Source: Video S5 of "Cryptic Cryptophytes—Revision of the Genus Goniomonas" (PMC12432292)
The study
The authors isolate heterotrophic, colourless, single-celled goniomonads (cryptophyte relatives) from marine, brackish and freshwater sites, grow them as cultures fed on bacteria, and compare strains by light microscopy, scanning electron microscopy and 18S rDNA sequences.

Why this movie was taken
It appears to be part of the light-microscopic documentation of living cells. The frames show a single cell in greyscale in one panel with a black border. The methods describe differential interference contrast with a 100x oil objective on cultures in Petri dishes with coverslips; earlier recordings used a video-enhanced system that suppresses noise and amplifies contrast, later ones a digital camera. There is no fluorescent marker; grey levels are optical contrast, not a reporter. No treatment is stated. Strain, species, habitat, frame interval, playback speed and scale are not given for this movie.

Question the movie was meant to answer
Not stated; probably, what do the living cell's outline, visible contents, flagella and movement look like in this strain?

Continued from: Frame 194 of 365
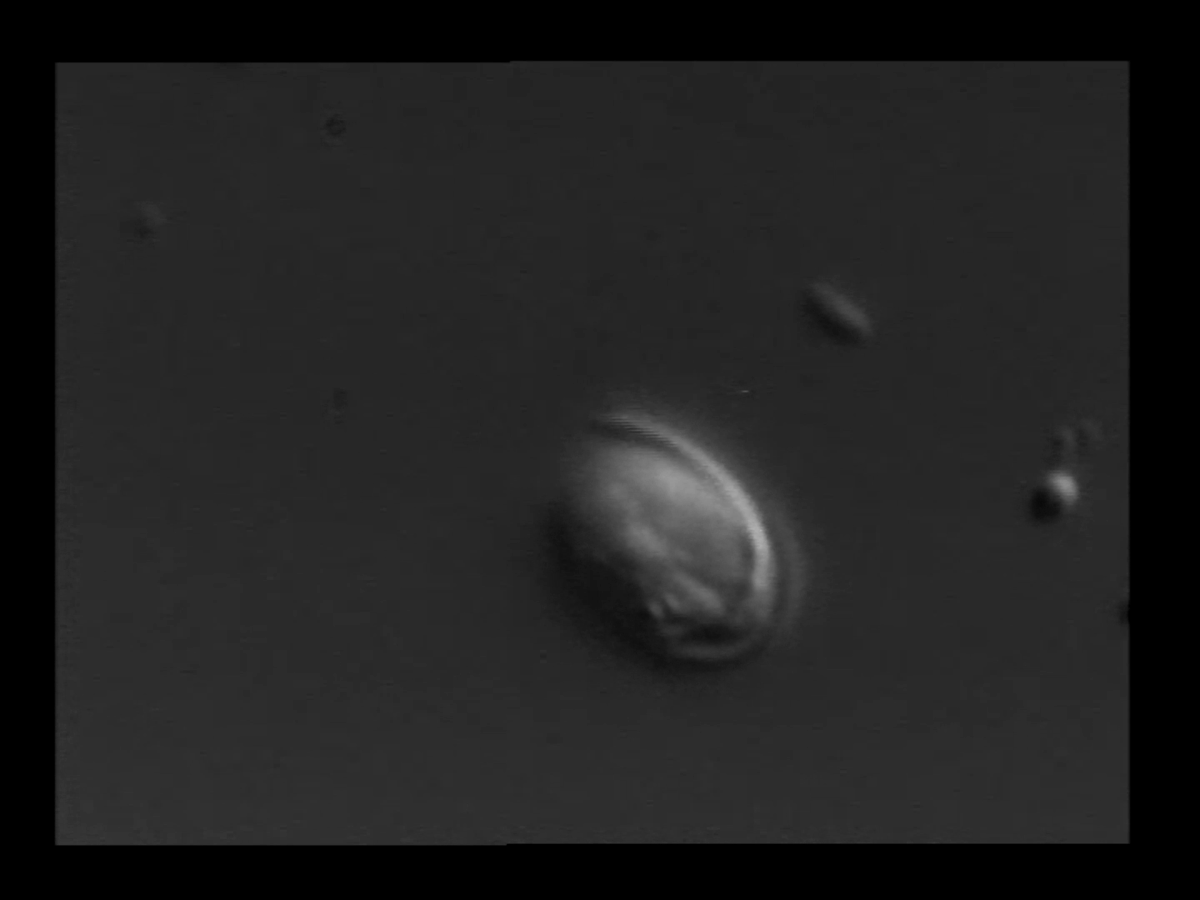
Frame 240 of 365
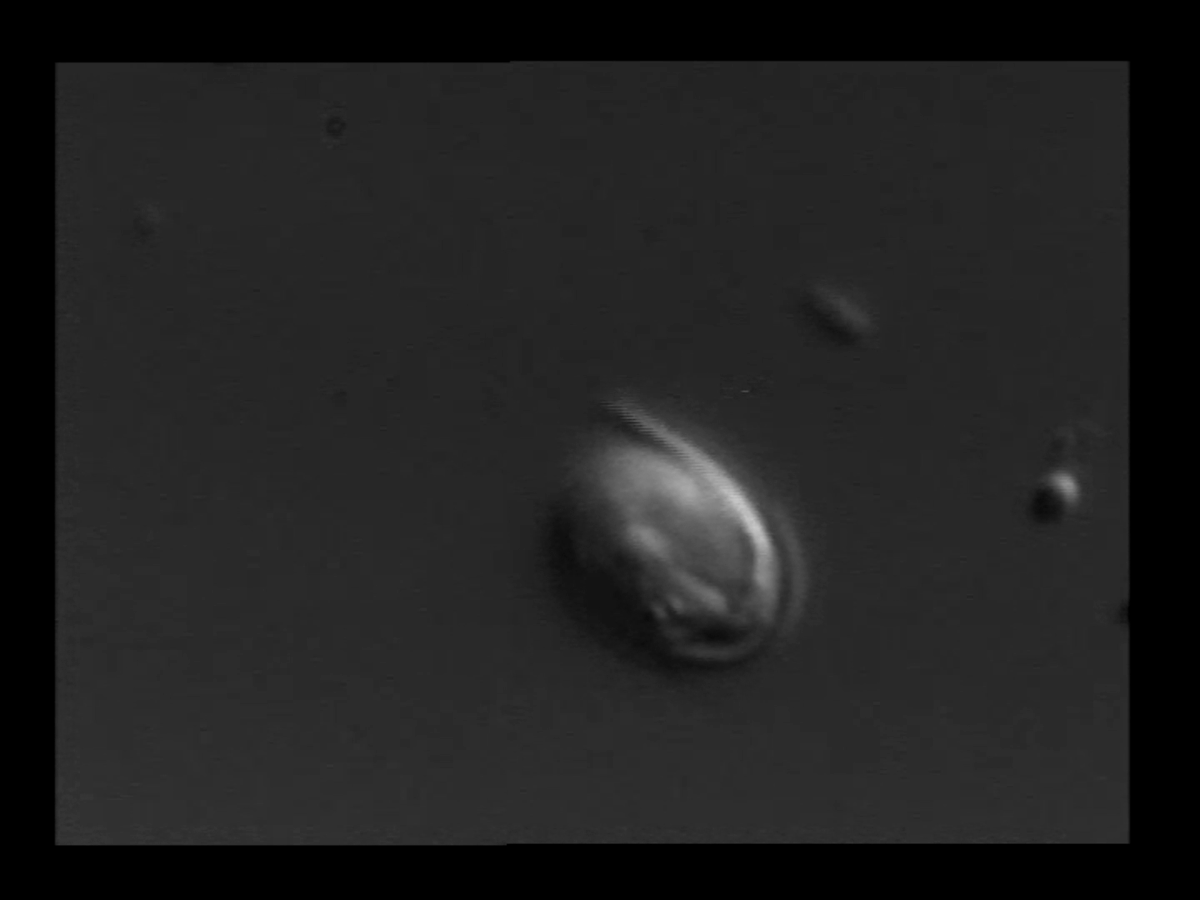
The goniomonad brings its flagellum fully against the body, keeps it close, and then swings it out again. The distal shaft settles along the upper edge by about frame 203 and stays there for roughly 30 frames, flattening, lifting slightly at about frames 218-225 and blurring repeatedly, but never standing clear. It then springs out between one frame and the next, at about frame 237, its distal half smeared by motion. This resembles the first swing-out, so the flagellum probably has two favoured postures, wrapped and extended, with quick dynein-driven switches between them. The blur during the wrapped phase shows that it is not motionless there.

The basal curve again stays almost fixed and the body does not recoil visibly, consistent with an anchored cell. The rod nearby, probably a bacterium, is not drawn in.

As focus moves deeper into the cell, the central refractile body and those near the front sharpen, without visible discharge or fusion; the outer body seen early in the recording has not come back. The outer arc ignores the stroke, so it is separate from the moving distal shaft. It stands off the edge by about a tenth of the cell's length, nearly as it did early on despite the focus changes. That argues against a simple fringe and leaves a resting second flagellum or a cell margin as the better candidates.

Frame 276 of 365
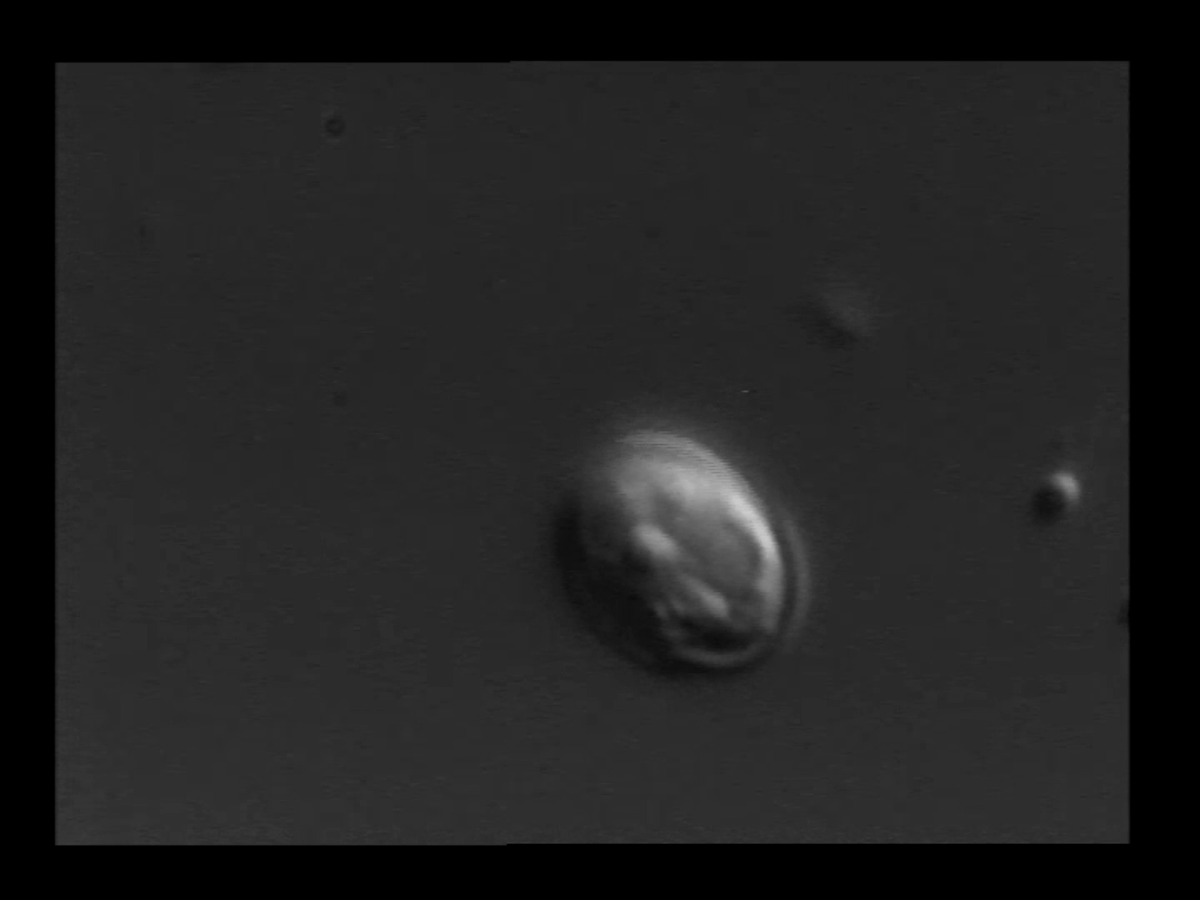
The goniomonad now strokes its flagellum repeatedly instead of holding one posture. The distal shaft curls toward the upper edge and then swings outward about five times, at roughly frames 247, 251, 256, 263 and 271, reaching furthest in the middle of the series, before it finally lies blurred against the cell. Between these outward excursions it passes through smooth intermediate arcs standing clear of the body. That weakens my idea of two favoured postures with quick switches; a graded beat with pauses fits better. Swings are spaced four to eight frames apart, but without a stated frame interval this gives no true frequency, and the smeared frames leave room for faster movements.

The shaft departs from the cell at nearly the same shoulder each time, while the part nearer the tentative front barely moves. Dynein-driven sliding probably bends the axoneme mainly beyond that point, with the proximal part stiff or held against the surface.

This busier beating does not carry the cell away, although the body has crept slowly toward the arc-bearing side, by about 4% of its length since frame 161, while a stationary particle kept its sideways position. Loose attachment fits better than a rigid anchor. The nearby rod fades through focus change, uncaptured. As focus moves deeper, the refractile bodies sharpen without rearranging, and the outer arc moves along with the creeping body but does not follow the beat.

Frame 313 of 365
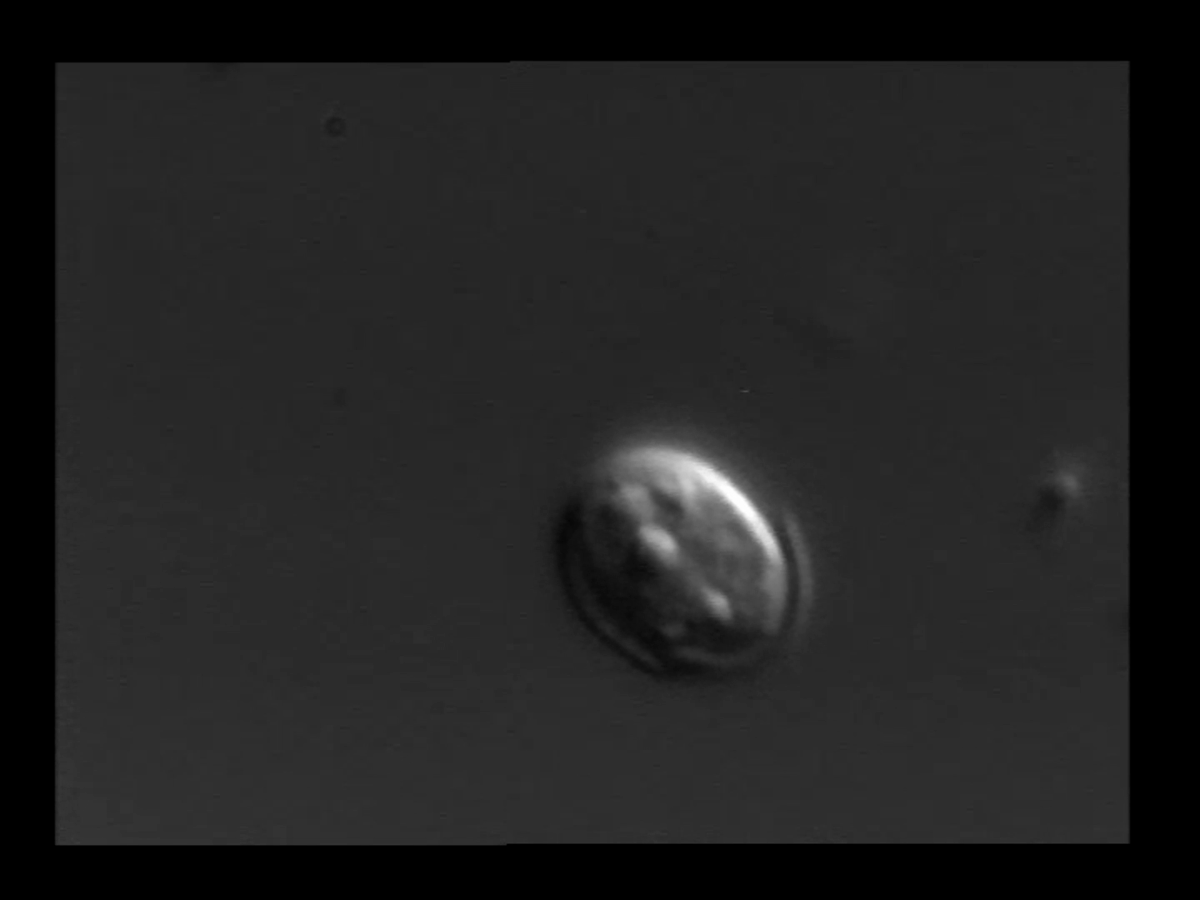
The goniomonad makes one more outward stroke, and then its flagellum can no longer be followed. The shaft lies blurred against the upper edge until about frame 283, its distal part lifts clear as a short filament at about frames 285-289, and from about frame 291 that edge is smooth. It may be wrapped and quiet, but focus moves deeper into the cell at the same time, so the flagellum may simply have left the focal layer; I cannot claim that beating has stopped. The body keeps its outline and creeps only slightly further, still consistent with loose anchorage.

In this deeper layer, the refractile bodies appear as separate compact inclusions, with further ones toward the end opposite the tentative front. Their scattered arrangement fits food vacuoles or storage granules better than a single ejectisome row, and none visibly discharges or fuses.

A thin rim now also follows the flank opposite the outer arc. That rim could be the cell margin, but the arc stands farther out and keeps nearly the same distance from the edge through many focal levels. A real structure beside the cell, such as a resting second flagellum, therefore remains more likely than an optical fringe, although a margin at another depth is not excluded.

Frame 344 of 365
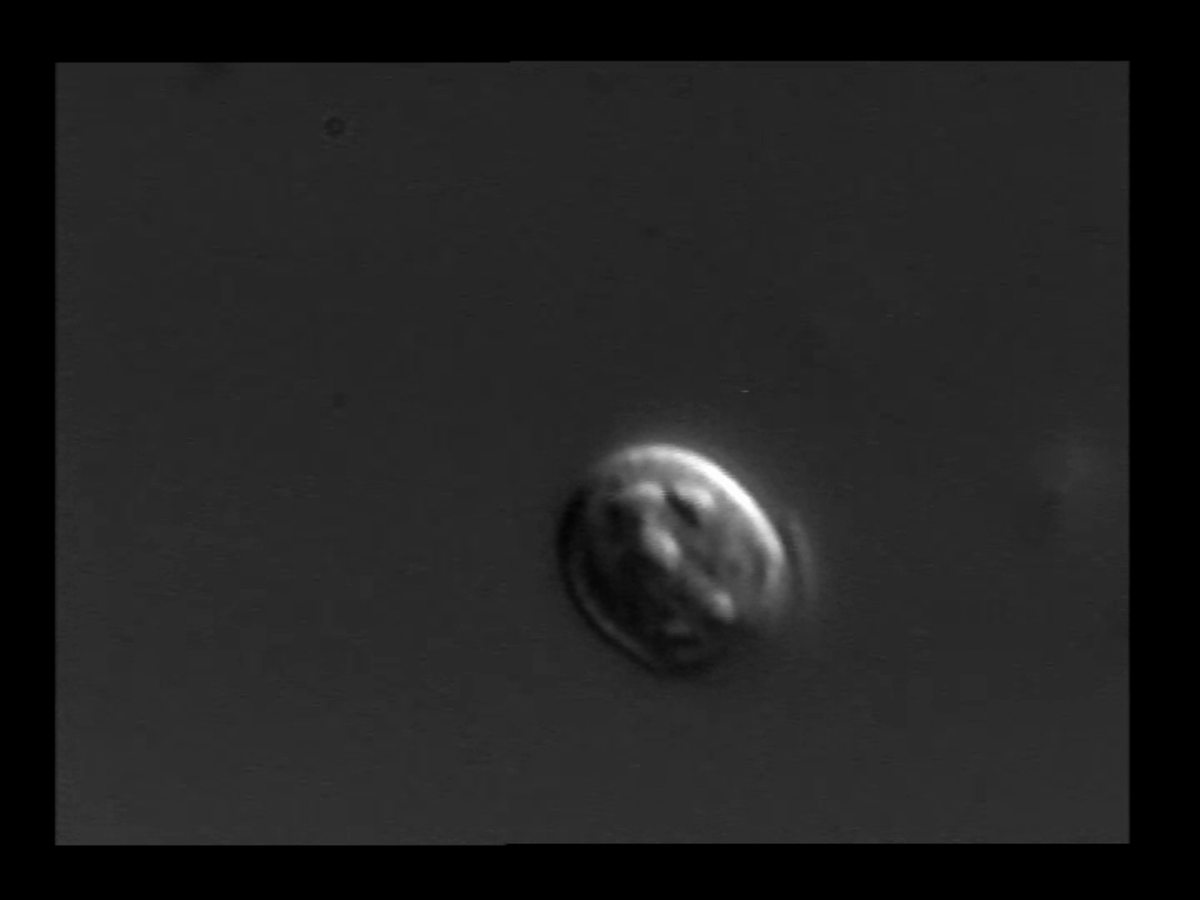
The goniomonad stays nearly in place and keeps its shape while focus moves deeper, so the interval shows more of its interior than of its activity. No flagellar stroke is seen, but the stationary particle beyond the cell fades as well, so the flagellum may simply be out of focus. The body creeps by about 1% of its length, although no stroke is visible to drive it.

A further inclusion gains contrast beneath the upper edge. Its light and dark sides fall in the same order as the whole cell's, suggesting it is denser than the cytoplasm. That favours a food vacuole with contents or a storage granule over a watery contractile vacuole, and it shows no fill-and-empty cycle.

A pale ridge now links the central body to the one nearer the tentative front. It could be a row of ejectisomes, the edge of a furrow or closely packed inclusions, so my preference for scattered vacuoles or granules was too firm.

The outer arc fades while the opposite flank rim persists. The two therefore lie at different depths and need not be the same kind of structure, which leaves room for the arc to be a resting second flagellum.

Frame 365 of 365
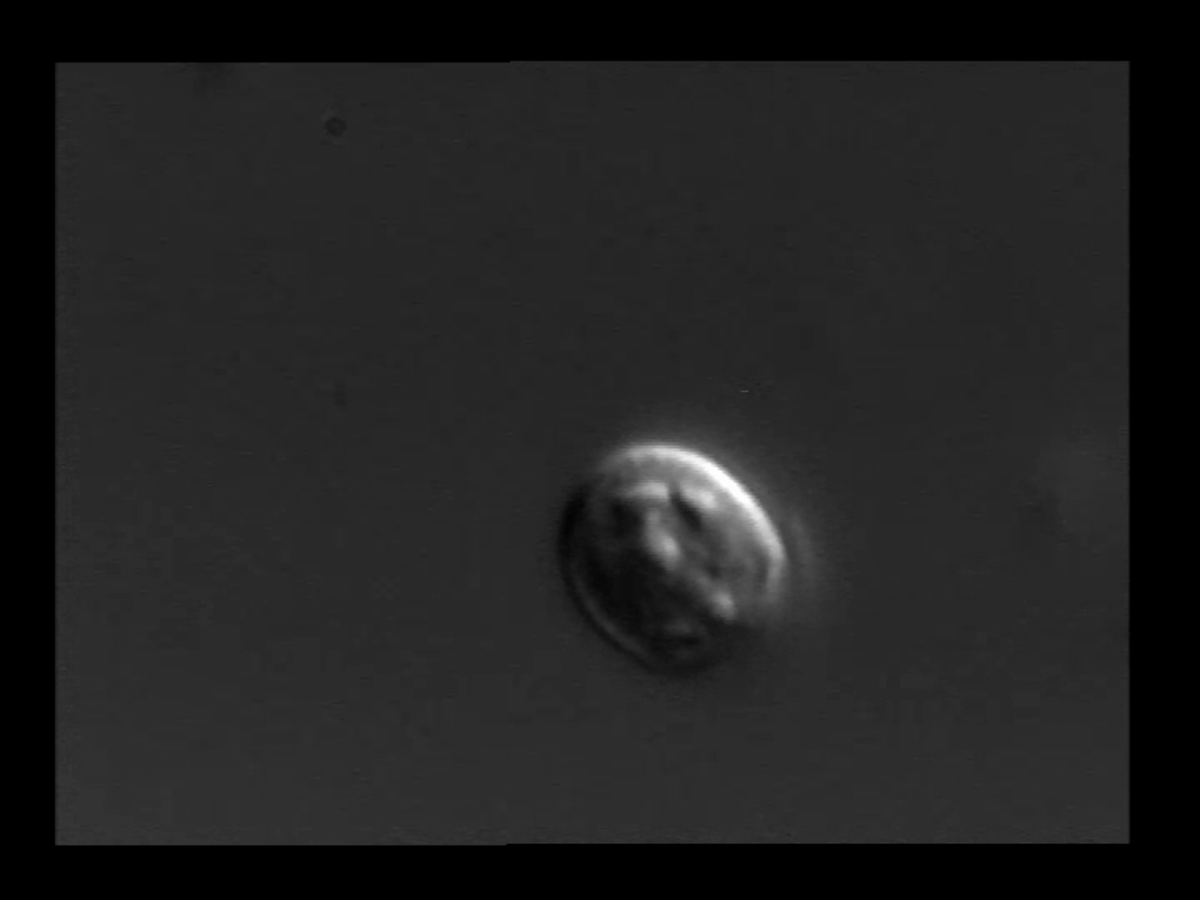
The goniomonad ends the recording close to where it began, with its outline unchanged, so it is probably still loosely anchored; in all it has crept about 7-8% of its length toward the arc-bearing side. No flagellar stroke shows along the upper edge, but even the stationary particle beyond the cell has almost faded out. The flagellum could be resting against the body or simply outside this deeper focal layer.

The pale ridge toward the tentative front persists as the surrounding bodies change contrast slightly. That makes it more likely to be a real structure than a chance alignment of blur, but still does not separate an ejectisome row from a furrow edge or packed inclusions. The inclusions hold their order over this interval, yet their pattern differs from the opening frames at similar depth: the rounded body far from the front is not there, and two bodies lie beneath the upper edge. Slow movement of vacuoles or a slight roll of the cell would both fit. Nothing discharges, and no vacuole visibly fills or empties; without a time scale, a slow contractile cycle cannot be excluded.

The outer arc dims further without changing curvature, so it gives no sign of beating, and whether it is a second flagellum remains unresolved.

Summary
This goniomonad works its flagellum against a shape-holding body, probably kept near one place by loose attachment. A probable bacterium swims past uncaptured in frames 16–63. From about frame 41 a flagellum moves along the upper edge, and at frame 68 it springs clear. It folds back and re-extends twice by frame 90, then stays extended, with only slight sway, until about 177. Small flutters lead to a return stroke at 191–193; the flagellum lies mostly wrapped until it springs out at 237, and then swings out about five times by 276. After a last outward stroke at about 285–289 it is lost as focus moves into the cell. Bending is mainly distal, probably driven by axonemal dynein, while the basal curve around the tentative front barely changes.

The body was not perfectly still. It crept about 7–8% of its length toward the arc-bearing side between the early and last frames, about 4% of it between 161 and 276, while a stationary particle kept its sideways position. No prey capture, discharge or vacuole cycle was seen. The frame interval is not given. One frame in six repeats, as when 25-frame video is converted to 30; if playback is real time, the movie lasts about 12 s and the busy phase has about four visible swings per second, but this is only a guess.

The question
The movie partly answers the probable question of what the living cell looks like and how it moves. It clearly shows a firm oval outline and refractile inclusions (1, 365), and one long flagellum that can wrap the body or stand clear (74, 161, 276). Movement is intermittent stroking with almost no displacement, so swimming is not documented. Goniomonads are described with two unequal anterior flagella [PMC6260725]. The outer arc could be the second one: it moves with the body, ignores the strokes, and keeps nearly the same distance from the edge through many focal levels, which argues against a fringe. In another recording from the study (Video S2), a similar arc around one end of the cell has a free tip. No free tip or beat is seen here, so the identification is not established. Oblique surface lines (98, 161) are only possibly periplast relief. Ejectisomes, contractile vacuole, species and habitat cannot be determined.

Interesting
The flagellum pauses while extended, from about 90 to 177, then resumes strokes. This could mean that dynein activity is switched by calcium or by surface contact. I am fairly sure of the pause, but not of the cause. High-speed imaging of attached and free cells, with calcium altered, would test it.

The cell creeps slowly in one direction, and does so during the flagellar pause (117–161) and after the last visible stroke as well as during the beating. It may be tethered loosely, glide, or be pulled by a flagellum out of focus. I am fairly sure of the creep; its spread over time makes the visible strokes an unlikely sole cause. Tracking the body and fixed particles at constant focus, with tracer beads for flow, would separate these.

The inclusions change. At matched focal depth, a rounded body far from the tentative front is clear at about frame 63 but absent at 195–230, where a more central body stands out; at the end, two bodies lie beneath the upper edge. Focus alone is therefore an unlikely explanation, but vacuole movement and a small roll of the cell both remain possible. I am moderately sure of the change and unsure of its cause. Timed focal stacks of cells fed labelled bacteria would decide.

